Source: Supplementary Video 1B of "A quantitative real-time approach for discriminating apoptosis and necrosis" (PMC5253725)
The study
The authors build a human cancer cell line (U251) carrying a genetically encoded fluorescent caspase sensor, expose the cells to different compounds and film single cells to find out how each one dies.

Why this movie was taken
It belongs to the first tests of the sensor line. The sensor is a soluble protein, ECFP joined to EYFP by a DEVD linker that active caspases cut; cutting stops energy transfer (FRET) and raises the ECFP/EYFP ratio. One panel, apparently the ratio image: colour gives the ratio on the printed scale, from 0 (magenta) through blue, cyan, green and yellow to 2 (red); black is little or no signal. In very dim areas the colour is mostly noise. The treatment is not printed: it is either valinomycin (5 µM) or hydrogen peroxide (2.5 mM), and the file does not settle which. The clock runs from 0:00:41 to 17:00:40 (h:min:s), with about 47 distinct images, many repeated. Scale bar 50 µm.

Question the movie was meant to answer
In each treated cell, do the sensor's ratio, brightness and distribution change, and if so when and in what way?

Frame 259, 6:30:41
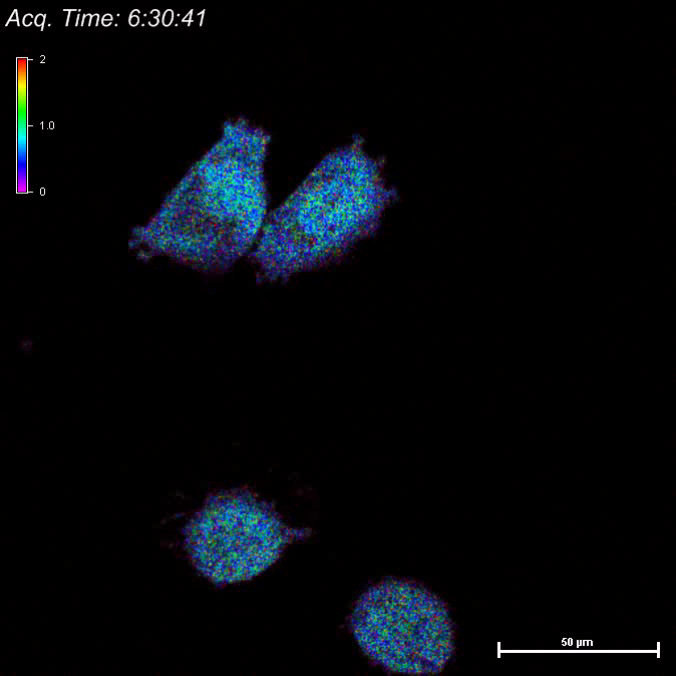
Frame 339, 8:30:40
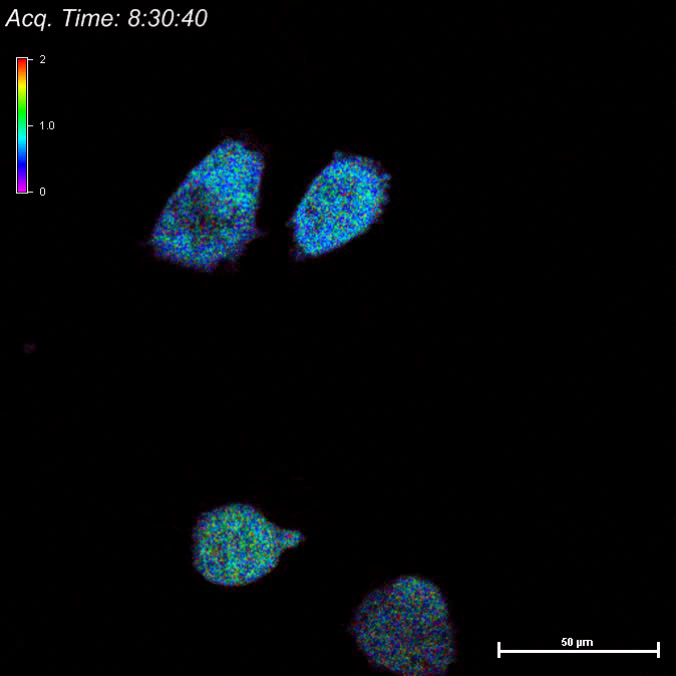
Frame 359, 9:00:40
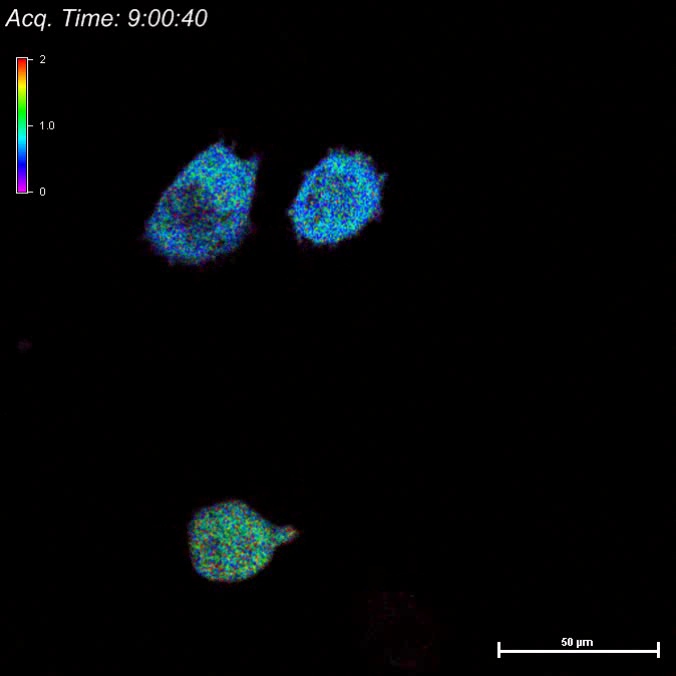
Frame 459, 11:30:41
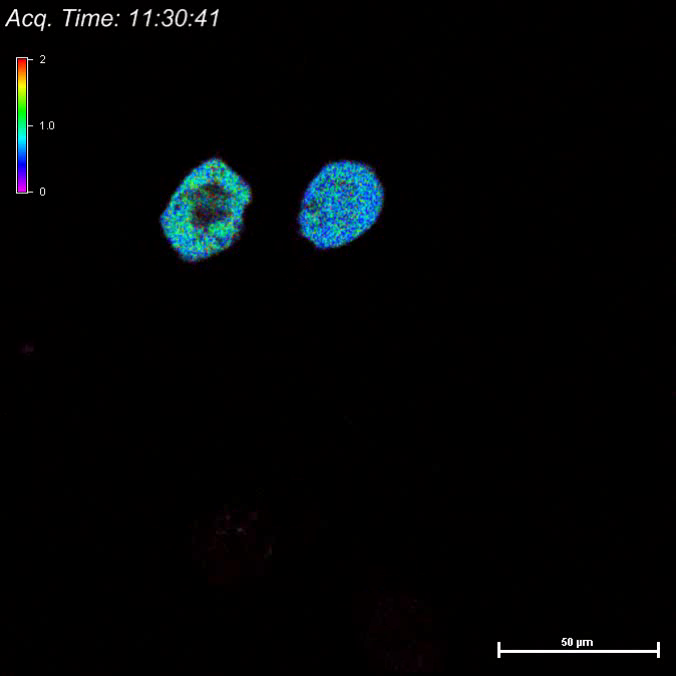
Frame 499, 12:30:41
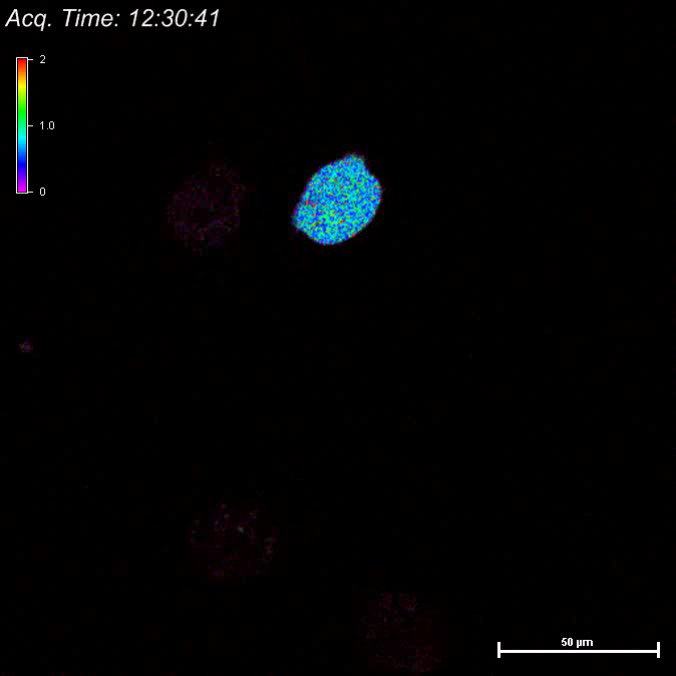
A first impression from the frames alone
Graded, hours-long sensor ratio rise without blebbing or fragmentation in one of four cells. Seen: this cell's ratio drifts from about 0.6 to nearly 0.8 by 8:30, then goes to 0.9, 1.4, 1.7 and about 1.9 by 11:00. It stays smooth, round and tethered throughout. Known: executioner caspase activation in single cells is usually fast and close to all-or-none, and it commonly drives blebbing through ROCK1 cleavage. Inference: a slow drift followed by a 1.5 h climb suggests throttled caspase activity (low ATP, partial apoptosome assembly or oxidised caspase cysteines), another protease cutting the linker, or progressive EYFP damage. The cell may lack the ATP to bleb even with cut sensor. If so, a high endpoint ratio would not by itself mean classical apoptosis.

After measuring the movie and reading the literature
Slow sensor change in one valinomycin-treated cell
In 1 of 4 filmed cells given valinomycin, a sensor of cell-suicide enzymes changed fully but gradually, over roughly two to three hours, while the cell looked round and smooth at every half-hour picture, and the cell then lost the sensor abruptly; why it was slow was not tested.

The cells carry a protein that changes colour when caspases cut it. The tests that would show why one cell changed slowly (caspase inhibitor, uncleavable sensor, ATP sensor, faster imaging) are absent from this material, so the cause is untested.

What is seen is real, in 1 of 4 cells. With one picture per half hour, its ratio goes 0.77, 0.95, 1.38, 1.76, 1.88, 1.92 from 8:30 to 11:00 and the sensor is gone by 11:30. In the merged companion, cyan rises while yellow falls until 10:00. The cell is round, tethered and unfragmented in 8 of 8 pictures from 7:30 to 11:00; blebbing between pictures would be missed.

Several results narrow this. Most drift before 7:00 is a display effect, because dim pixels read low in all four cells. After 10:00 both colours fall, so sensor loss or failure of the yellow protein joins in. The outline becomes slightly less round by 11:00. The upper-left cell also rises partly, to about 0.8. The estimate of 1.8-2.7 h for 10-90% cutting depends on assumed brightness.

Is it slow? In CCCP-treated cells at the same displayed step, 15 of 20 positions went from 0.52 or less to at least 0.92 in one step; 5 of 20 passed through 0.77-0.89. None took two or more intermediate pictures; this cell took about four. These were fixed positions rather than tracked cells, in a denser field with an extra marker. The CCCP cells break up. The similar fold change, 2.8 against about 3.2, favours cutting but does not exclude loss of yellow fluorescence.

Fig. 1c settles the drug as valinomycin, removing the peroxide idea. The authors print this cell and describe cleavage followed by sudden release, secondary necrosis. Supplementary Fig. S1 shows a second valinomycin field: of two rising cells, one is smooth and graded, the other has protrusions and bodies. So missing blebs are not a general result of valinomycin.

Best account: gradual caspase-like cutting, then membrane failure (about 65%). Loss of yellow fluorescence and another protease remain at about 15% each. Low ATP is known to reduce blebbing in apoptotic cells (PMC7556867), but linking that to this cell is inference. What remains beyond the source paper is a slope and an outline measured in one cell: real, modest, and of a known kind.

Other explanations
1. EYFP failure (acid, chloride, damage) as main cause: about 15%. For: EYFP is pH sensitive (PMC5607329, abstract); acceptor loss also frees ECFP; fold exceeds the CCCP plateau; both channels fall after 10:00. Against: fold near that of fragmenting CCCP cells. The steady upper-right cell rules out a field-wide cause only; it may simply not have been dying. Decisive test (uncleavable sensor) not available.
2. Another protease (cathepsin, calpain): about 15%. For: few apoptotic shape changes. Against: nothing specific. Not testable here.
3. Ordinary cell-to-cell variation in caspase speed, with no energy limit: this is inside the 65%, and cannot be separated from a throttled caspase with one cell. The same group described gradual- and sudden-acting drugs, on populations (PMC3103529).
4. Display or brightness artefact for the main rise: about 1%; it does explain most of the drift before 7:00.
5. Other or mixed causes: about 4%.
6. Peroxide oxidation of caspases: excluded as stated, the drug is valinomycin.

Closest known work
Nearest, opened: PMC5253725 (source). Same: this very cell, sensor change, then release, called secondary necrosis. Left as new: only the measured slope of 1 cell and its smooth outline, with the contrast to CCCP.
PMC7556867 (opened, passages): single-cell caspase-3 and ATP in apoptosis; ATP typically depleted within 2 h of caspase-3 onset; forced ATP depletion reduces blebbing in PANX1-deficient cells. Differs: HeLa, other stimuli, no slow sensor rise reported in the passages read.
PMC3103529 (opened, passages; same group): gradual- and sudden-acting drugs. Differs: population profiles.
PMC3503975 (opened, passages): rapid caspase-3 activation in single HeLa cells after Fas.
PMC8087448 (abstract only): ROCK1 cleavage needed for forceful contraction and blebbing.
PMC4649531 (abstract only): caspase-dependent regulated necrosis.
Recalled, not tested: Rehm 2002/2006 (rapid, and XIAP-limited slow, cleavage); Leist and Eguchi 1997 (ATP and death type).

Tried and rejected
Drift before 7:00 as slow cutting: mostly rejected, displayed ratio follows brightness in all four cells. Tether ahead of body (1.61 against 0.95): rejected with a stricter mask, 0.96 against 0.95. 'All CCCP cells switch in one step': withdrawn, 5 of 20 positions passed through one intermediate picture. 'Lower-right cell rises before loss': withdrawn, its brightness was already falling. 30 min sampling as the sole reason for a graded look: unlikely, the CCCP movie has the same displayed step. H2O2: median 0.46 falling to about 0.1 as sensor is lost; the share of pixels above 0.8 grows from 0.01 to about 0.27, which I read as noise in very dim signal, without proof. Doxorubicin kinetics were not measured. Searches found no direct match for slow caspase kinetics under valinomycin. Table S1 unavailable.

